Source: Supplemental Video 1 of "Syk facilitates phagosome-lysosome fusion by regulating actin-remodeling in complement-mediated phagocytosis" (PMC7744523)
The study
The authors turn human leukaemia HL60 cells into macrophage-like cells with vitamin D3 and TPA, feed them complement-coated particles, and compare parental cells with cells lacking the tyrosine kinase Syk to test what Syk does during complement-mediated phagocytosis.

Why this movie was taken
It shows the parental (Syk-expressing) cells; a companion movie shows Syk-knockout cells. Cells were given complement-opsonized Texas Red-labelled zymosan particles for 15 min, unbound particles were washed off, and the cells were followed live in medium with LysoTracker Green. Left panel: DIC (transmitted light). Right panel: LysoTracker Green (green), a dye that marks acidic organelles such as lysosomes. No separate Texas Red panel is seen in the frames checked. Images were taken about every 30 s, from 35 to 75 min after zymosan was added; the printed clock runs from 0 to 40 min. Playback is 2 time points per second. Scale bar 10 µm.

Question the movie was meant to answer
In parental cells, how do the zymosan particles and the LysoTracker-labelled compartments behave relative to each other over time?

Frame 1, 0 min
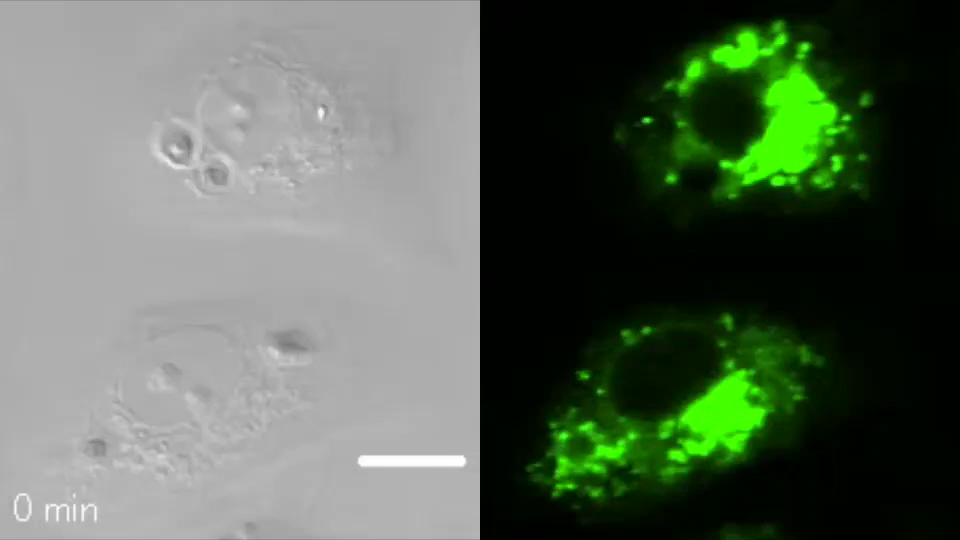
These are two HL60-derived macrophage-like cells, about 35 min after meeting complement-coated zymosan. Macrophages generally bind iC3b on such yeast-wall particles through complement receptor 3 (αMβ2 integrin), and actin remodelling draws them in. The new phagosome then normally matures: it moves inward on microtubules, acquires V-ATPase and fuses with late endosomes and lysosomes, becoming acidic and degradative. LysoTracker, a weak base trapped where pH is low, can report lysosomes gathering around a particle or the phagosome itself acidifying. The experiment asks how these steps unfold when Syk is present.

At this point the particles and most of the acidic compartment are still apart. In each cell, lysosomes are packed into a dense cluster beside the unlabelled nucleus, probably around the microtubule-organizing centre, with scattered puncta farther out. The upper cell holds two zymosan particles, roughly 3–4 µm wide, on the side of the nucleus away from its main cluster; one coincides with a LysoTracker-dark gap, and neither has a clear acidic rim. In the lower cell, the particle at one end sits in a dark hollow bordered by puncta, perhaps early lysosome recruitment, while the other lies over only faint signal. Transmitted light alone cannot prove that every particle is fully internalized.

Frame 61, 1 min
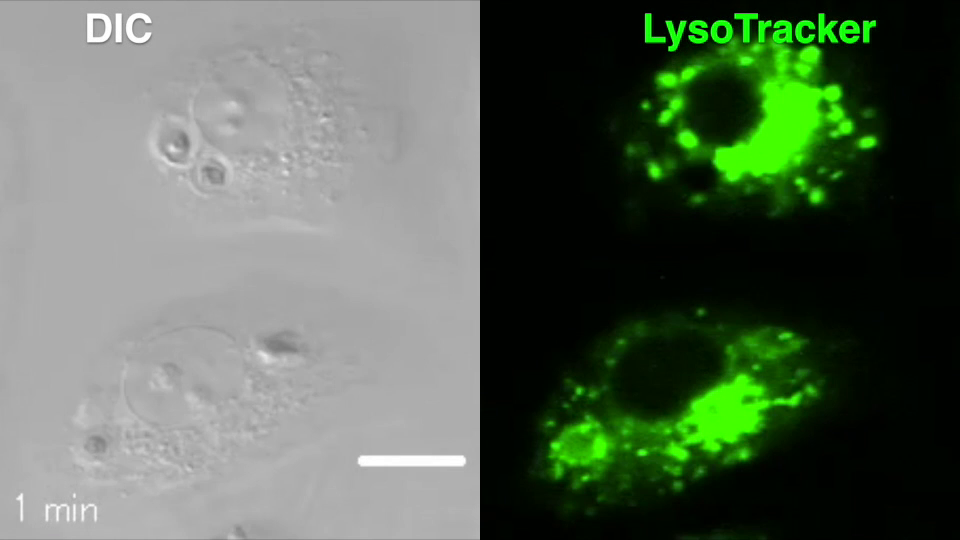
The lower cell appears to be bringing acidic compartments onto both of its particles. At the far end, the loose puncta that bordered the dark hollow have given way within about a minute to a compact, nearly continuous LysoTracker ring, with the signal inside roughly doubled. That particle has barely moved, so lysosomes are probably travelling to it and docking or fusing, which supports the earlier guess of early recruitment. The ring could equally be the phagosome membrane zone acidifying through its own V-ATPase; this dye cannot separate the two. The second particle moves about 0.9 µm toward the nucleus as a faint acidic haze over it strengthens, perhaps an early dynein-driven run.

The upper cell lags behind. Its particles remain in place and one still fills a LysoTracker-dark gap, so that compartment has not detectably acidified. The end of the perinuclear cluster now abuts this gap, and rounder puncta lie around the nucleus near the particles. This may be lysosome movement along microtubules, although a small focus shift could also bring vesicles into view.

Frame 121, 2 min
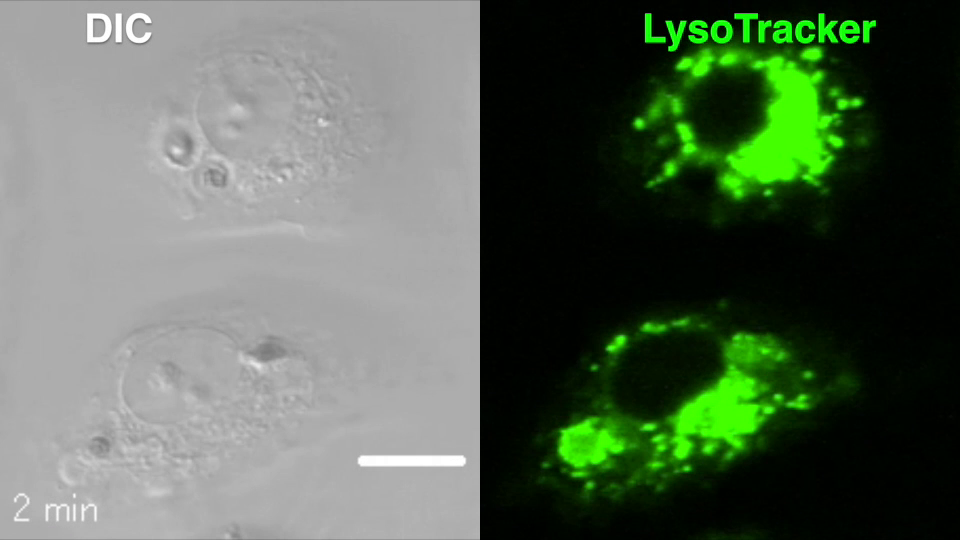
The lower cell is now concentrating acidic content at both of its particles. At the far end, the LysoTracker ring has brightened and partly filled in while staying on its particle, which favours lasting delivery over a chance passage of vesicles. Lysosomes are probably docking and fusing, with V-ATPase acidifying the phagosome. Lysosomes above or below the particle could also make the ring look filled. Beside the nucleus, the faint, spread-out signal at the second particle has tightened into a rounder, brighter patch. Particle and patch have both shifted about 1 µm toward the nucleus, so they are probably physically linked, perhaps as a phagosome being pulled inward by dynein.

In the upper cell, the small acidic vesicles rearrange within 30 seconds, and a short file of them now runs between the two particles, as expected of traffic along microtubules. The neighbouring gap remains dark, however: vesicles reach its border without detectable acidification inside, so proximity alone is not fusion.

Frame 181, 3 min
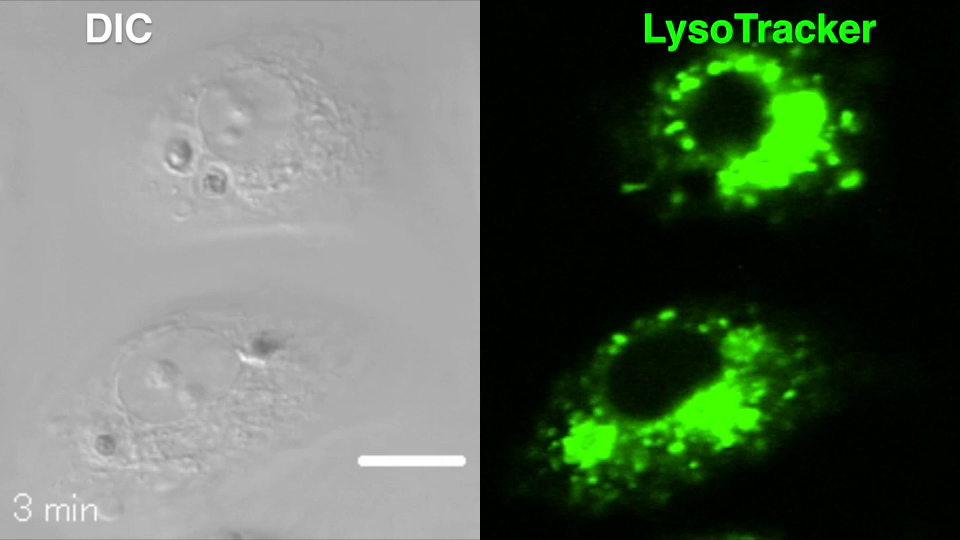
The lower cell keeps its acidic compartments attached to both particles. Beside the nucleus, the LysoTracker patch has drawn in its loose edge and become a rounder, grainy body about the size of the particle. This fits lysosomes packed over a phagosome, or a phagosome acidifying unevenly as separate vesicles fuse. At the far end, the bright patch and its particle have shifted together by about 0.5 µm toward the nucleus. That shared movement strengthens the case for physical attachment, though it is too small to establish directed transport.

In the upper cell, the file of vesicles between the particles broke up within 30 seconds, so it was passing traffic rather than stable docking. A single punctum sits by the inner particle, and an elongated vesicle, perhaps a tubule or one moving during the scan, appears near the outer one. The inner particle's gap stays dark despite the perinuclear cluster against it, so its maturation still lags, or the particle is not yet sealed inside.

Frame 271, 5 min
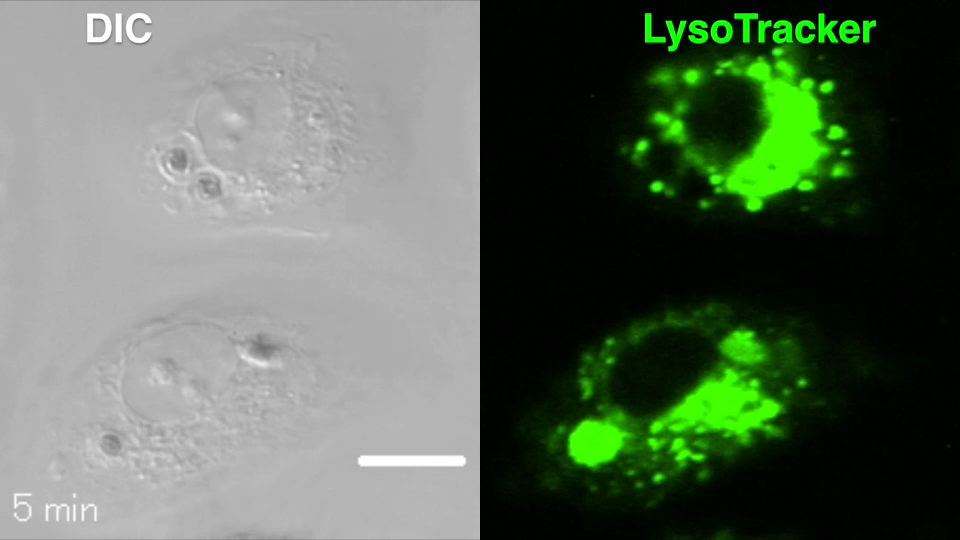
The lower cell has probably moved from gathering lysosomes around its far-end particle to merging them into an acidic phagolysosome. The ragged, grainy patch became a smooth, nearly uniform LysoTracker disc, mostly within the first minute, and then held its shape as loose puncta thinned around it. Fusion, with V-ATPase acidifying the shared lumen, explains this better than packed separate vesicles would. The disc is wider than the particle, though, and its saturated signal could hide a tightly docked shell. The patch beside the nucleus is also becoming rounder and more even, but remains dimmer and grainier, so that phagosome probably lags.

In the upper cell, both particles now sit in LysoTracker-dark gaps, with discrete puncta along their edges. Vesicles keep changing position there without filling either gap, so lysosome supply is not the obvious limit. Docking, fusion or phagosome sealing may be incomplete. Two cells exposed to zymosan together are thus at different stages, even with Syk present.

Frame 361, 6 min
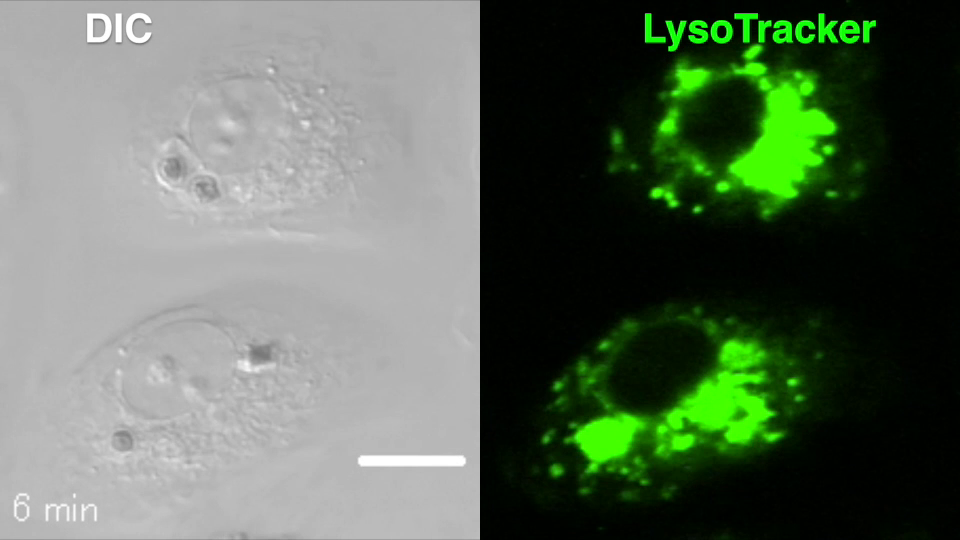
The lower cell is pulling its far-end phagosome inward while acidic vesicles keep gathering on it. The particle moves stepwise about 1 µm toward the nucleus and main lysosome cluster, fastest in the last 30 seconds, and its LysoTracker patch moves with it while the nucleus barely shifts. This continues the smaller earlier movement, so directed transport, probably by dynein on microtubules, is now more convincing.

The patch has lost its smooth outline, becoming lobed and ringed by bright puncta. This weakens my earlier inference of a fully merged phagolysosome: many vesicles may still be docked around it, or tubules may be budding from it. Beside the nucleus, the other patch brightens and now abuts the expanding main cluster, though a focus change could contribute.

In the upper cell, vesicles regroup around the nucleus and the main cluster becomes lobed, yet both particles remain in LysoTracker-dark gaps. Lysosome traffic is active there, but it still does not yield detectable acidification around the particles.

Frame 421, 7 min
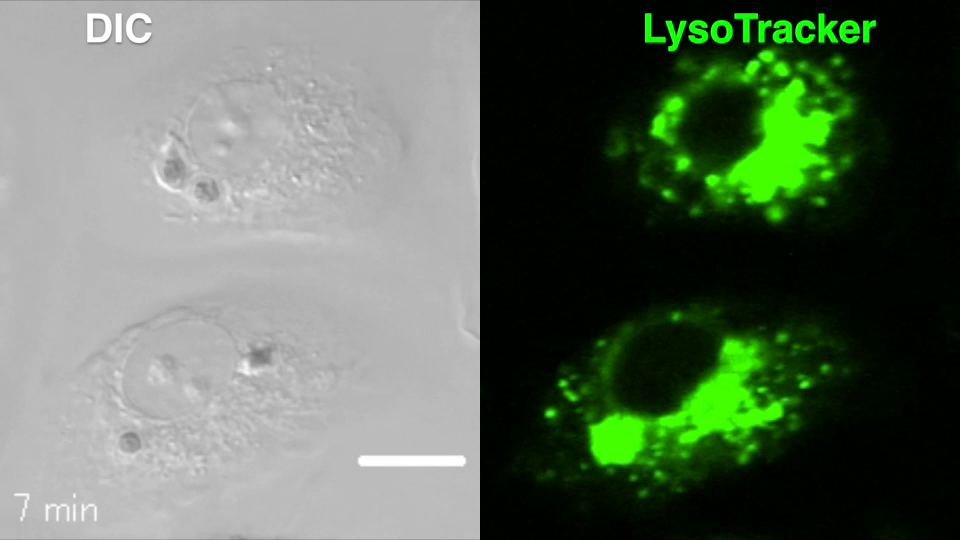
The lower cell keeps drawing its far-end phagosome toward the nucleus, with acidic content travelling on it. The particle advances about 0.7 µm at a fairly steady pace, its LysoTracker patch moves with it, and the nucleus shifts much less. Sustained movement in one direction further supports microtubule transport, probably by dynein. The patch also loses its lobes and becomes compact and even again, so the ragged outline in the last note was probably transient docking and fusion rather than lasting disassembly; saturation still hides whether the lumen itself is acidic. Beside the nucleus, the second particle's patch remains joined to the main cluster.

In the upper cell, the outer particle may be starting to recruit acidic membrane. A thin, faint LysoTracker rim with a few puncta now outlines its gap, and persists for two time points. Both gaps remain dark inside, so this suggests early docking or a few fusion events, without detectable acidification of the lumen. Vesicles squeezed against the particle could look the same.

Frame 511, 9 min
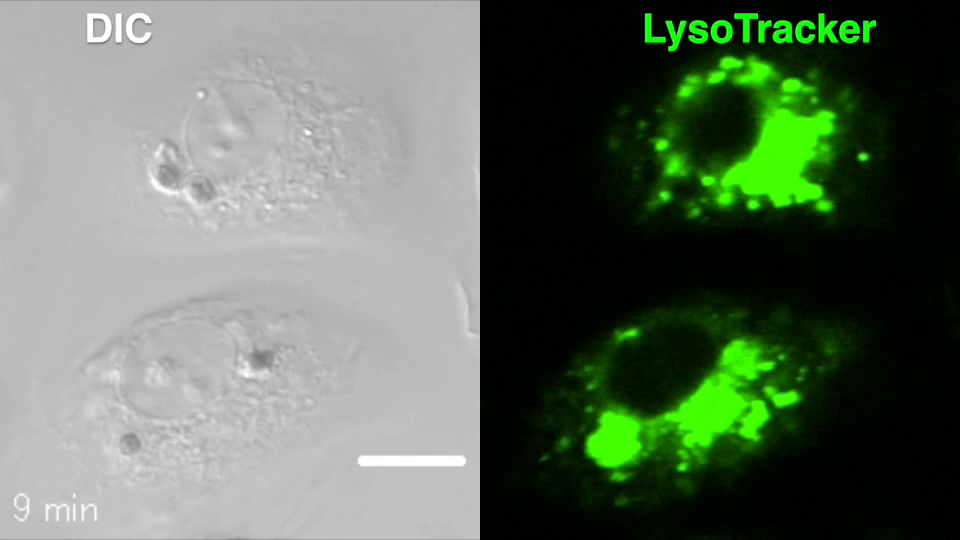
The lower cell has paused the inward transport of its far-end phagosome. The particle stays in place beside the nucleus for the whole interval, after moving about 0.7 µm in the previous one. Its dynein-driven run may have stalled, met opposing kinesin or become tethered, or the phagosome may simply have reached the crowded perinuclear zone. The phagosome keeps its bright LysoTracker patch, whose edge becomes lobed again, so association with acidic vesicles does not depend on ongoing movement. The second particle also keeps its patch. Loose puncta become sparser at both ends of the cell while the main cluster's outer edge breaks into large lumps, suggesting lysosome clustering or fusion, although focus could contribute.

In the upper cell, vesicles keep regrouping around the nucleus, but neither particle gains a stable acidic coat. The outer particle's faint rim has faded, so it was probably passing or loosely docked vesicles rather than the start of lasting recruitment. The inner particle's gap is bordered by several puncta yet stays dark, so fusion or sealing remains a more likely limit than vesicle supply.

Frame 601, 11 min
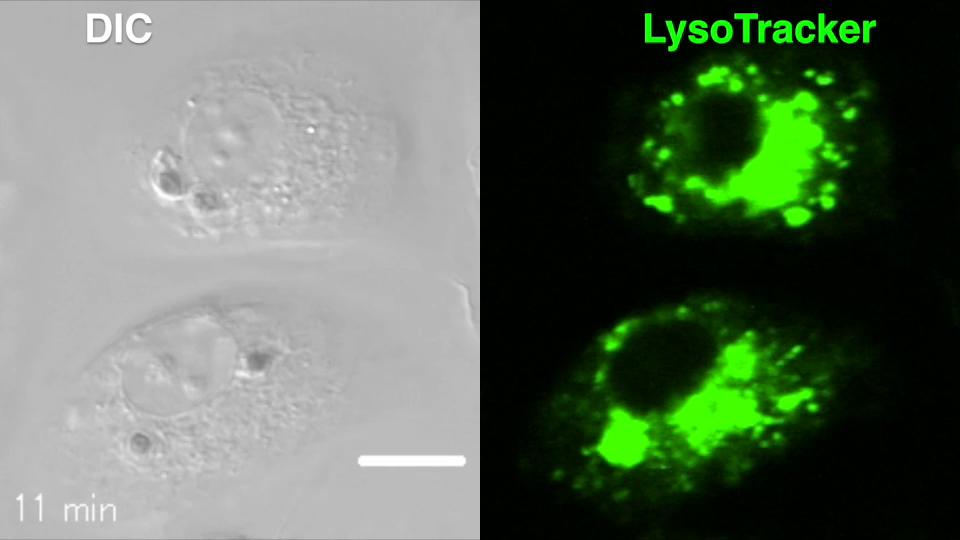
The upper cell has probably begun to bring acidic content over its inner particle. Discrete acidic vesicles encircle this particle, and a faint LysoTracker haze then fills what had been a dark gap, rising about two- to threefold in roughly 30 seconds and holding for the rest of the interval while the nucleus stays dark. An arm continuous with the main cluster borders its nuclear side. The haze could be small fusions starting to acidify the phagosome, or out-of-focus lysosomes closing over it. The outer particle's gap is still dark, so only one of the two neighbours has moved on. The whole cell drifts about 0.8 µm, carrying both particles.

The lower cell resumes transport of its far-end phagosome: the particle moves about 1 µm along the nuclear edge toward the main lysosome cluster, over half of it in the first 30 seconds, while the nucleus stays nearly still. Its LysoTracker patch travels with it. The earlier pause was therefore not permanent tethering; run-and-pause movement fits intermittent dynein engagement or competition with kinesin. The second particle stays put with its patch. The large lumps at the main cluster's edge break into small puncta and short streaks, so they were more likely temporary vesicle clumps than stable lysosome fusions.

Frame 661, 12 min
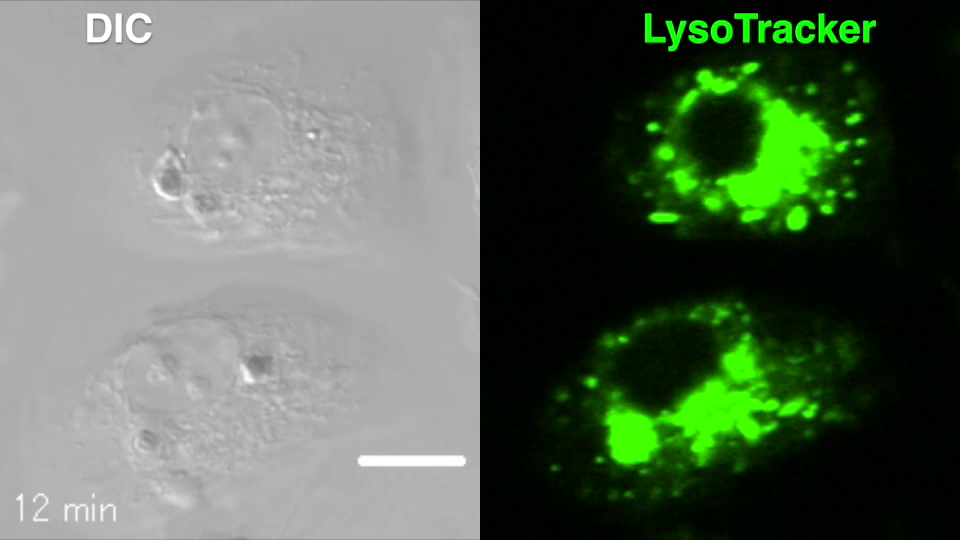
The lower cell continues to carry its far-end phagosome along the nuclear edge toward the main lysosome cluster. The particle moves about 0.8 µm in two similar steps, and its LysoTracker patch travels with it. The nucleus drifts the same way by at most about 0.2 µm, so most of this is transport within the cytoplasm, again in keeping with intermittent dynein pulling. The patch turns spiky, then compact and smooth-edged, probably another round of vesicles docking and merging or leaving. The second particle keeps its patch as nearby streaks of vesicles disperse. A fold appears at this cell's lower margin, possibly an actin-driven ruffle, though focus has shifted slightly.

In the upper cell, the acidic arm beside the inner particle breaks into separate puncta within 30 seconds, yet the faint haze over the particle outlasts it and is briefly stronger. Acidic signal therefore does not depend on that one arm, which slightly favours a change at the phagosome itself over a passing contact. An elongated vesicle now lies near the particles. The outer particle's gap stays much darker, so it still lags.

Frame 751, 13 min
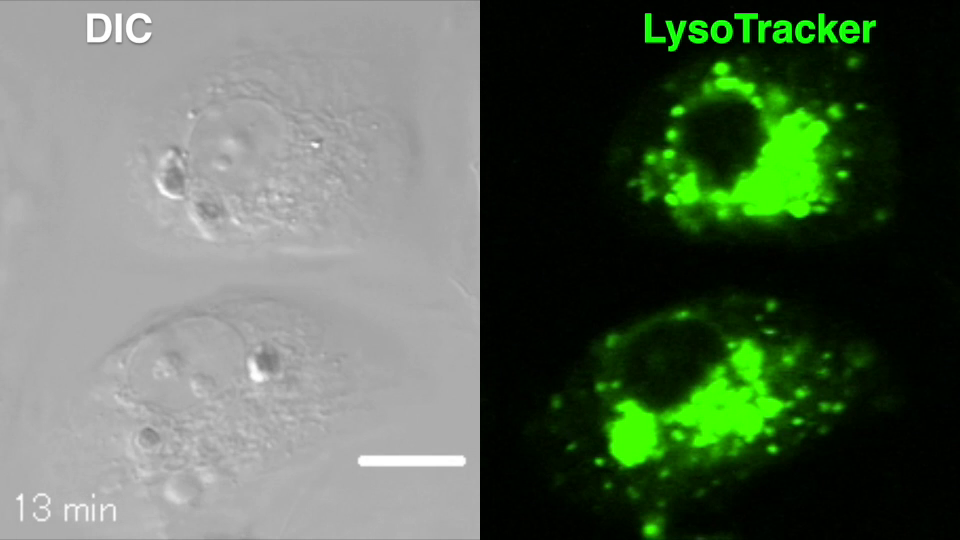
The upper cell is renewing acidic vesicle recruitment around its particles, more closely than in most earlier visits. Over the last two time points, puncta collect around the outer particle until several surround its still-dim centre, and a brighter LysoTracker clump forms at the nuclear side of the inner one. The haze over the inner particle, present since about 10 min, persists and strengthens at the end. Microtubule traffic is probably delivering lysosomes for docking. Haze lasting several minutes is more suggestive of acidification than the earlier visits that dispersed within a minute, although lysosomes just out of focus could still supply it.

The lower cell has nearly stopped transporting its far-end phagosome, which keeps its bright patch, another pause after a run. The second particle and its patch shift about 0.8 µm, but the nucleus shifts by a similar amount, so this is mostly cell drift. The streaks near it disperse into scattered puncta. The lower-margin fold becomes rounded lobes, then one main lobe, favouring active membrane ruffling or blebbing over focus alone. An acidic spot appears beyond it and brightens, perhaps lysosomes sent to the periphery.

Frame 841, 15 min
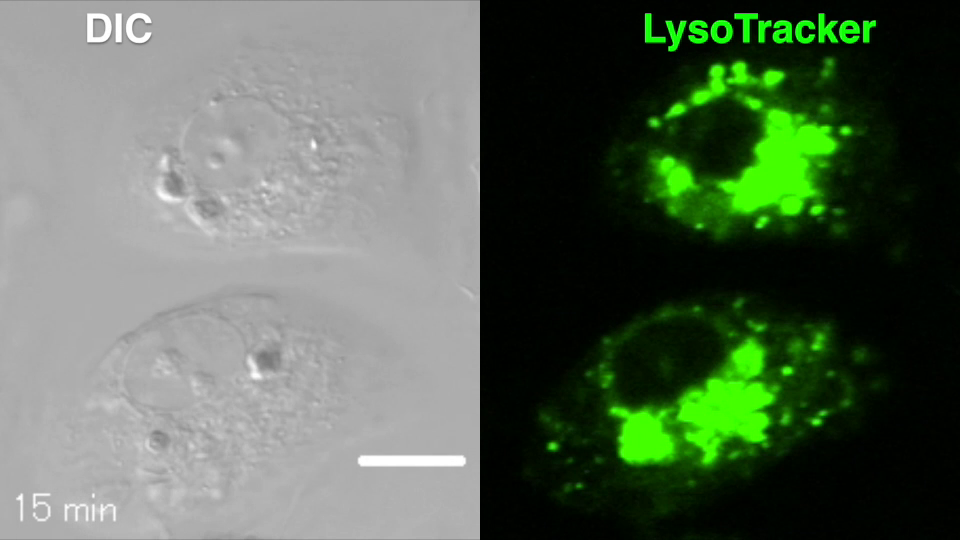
The upper cell is probably acidifying the phagosome around its inner particle. Puncta crowd over it and its haze dips, then over the last 30 seconds they give way to a dim, even LysoTracker disc that covers the particle and extends toward the main cluster. The signal never returns to the dark level seen before about 9 min. Small fusions delivering V-ATPase and acidic content into one lumen would produce this; if so, the phagosome is sealed, against my earlier doubt. Out-of-focus lysosomes could also look diffuse, and the even disc has only one time point. Around the outer particle, puncta thin, leaving a compact clump on its nuclear side and a faint haze over its centre, so it is no longer dark but still lacks a closed coat.

The lower cell jerks its far-end phagosome and patch about 1 µm toward the main cluster in one 30-second step, while the nucleus stays nearly still, then it pauses: another run probably driven by dynein. The second particle stays put with its patch. The lower-margin lobe collapses into wrinkles, fitting a retracting ruffle or bleb. The acidic spot beyond it leaves the field, so my suggestion of lysosomes sent to the periphery remains untested.

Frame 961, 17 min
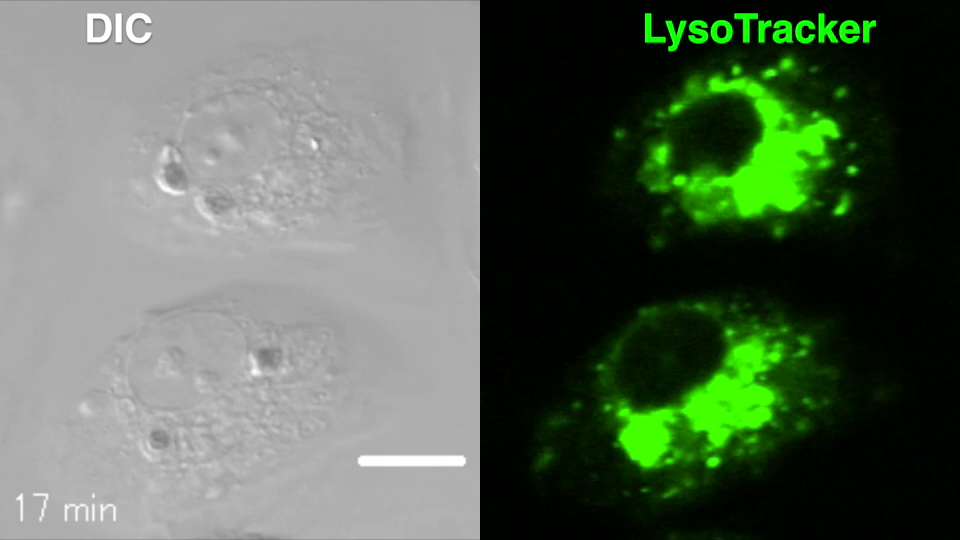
The upper cell is holding acidic signal on its inner particle, which strengthens the case that this phagosome is maturing. The LysoTracker patch is uneven and loses its disc outline at first, but a dim signal persists through the interval. By the end it is brighter and grainy, as expected if vesicles keep docking and fusing a few at a time. In the last step the particle moves about 1 µm toward the main lysosome cluster while the nucleus barely shifts, so dynein probably now pulls this phagosome too. Lysosomes above or below it could still supply some of the haze.

The outer particle's compact clump splits into puncta, and a faint haze becomes a partial rim around it. A similar rim faded earlier, so this recruitment remains provisional.

The lower cell leaves both particles nearly still. The far-end phagosome's patch loosens into puncta and now abuts the main cluster, probably exchanging vesicles there, while the second patch stays compact.

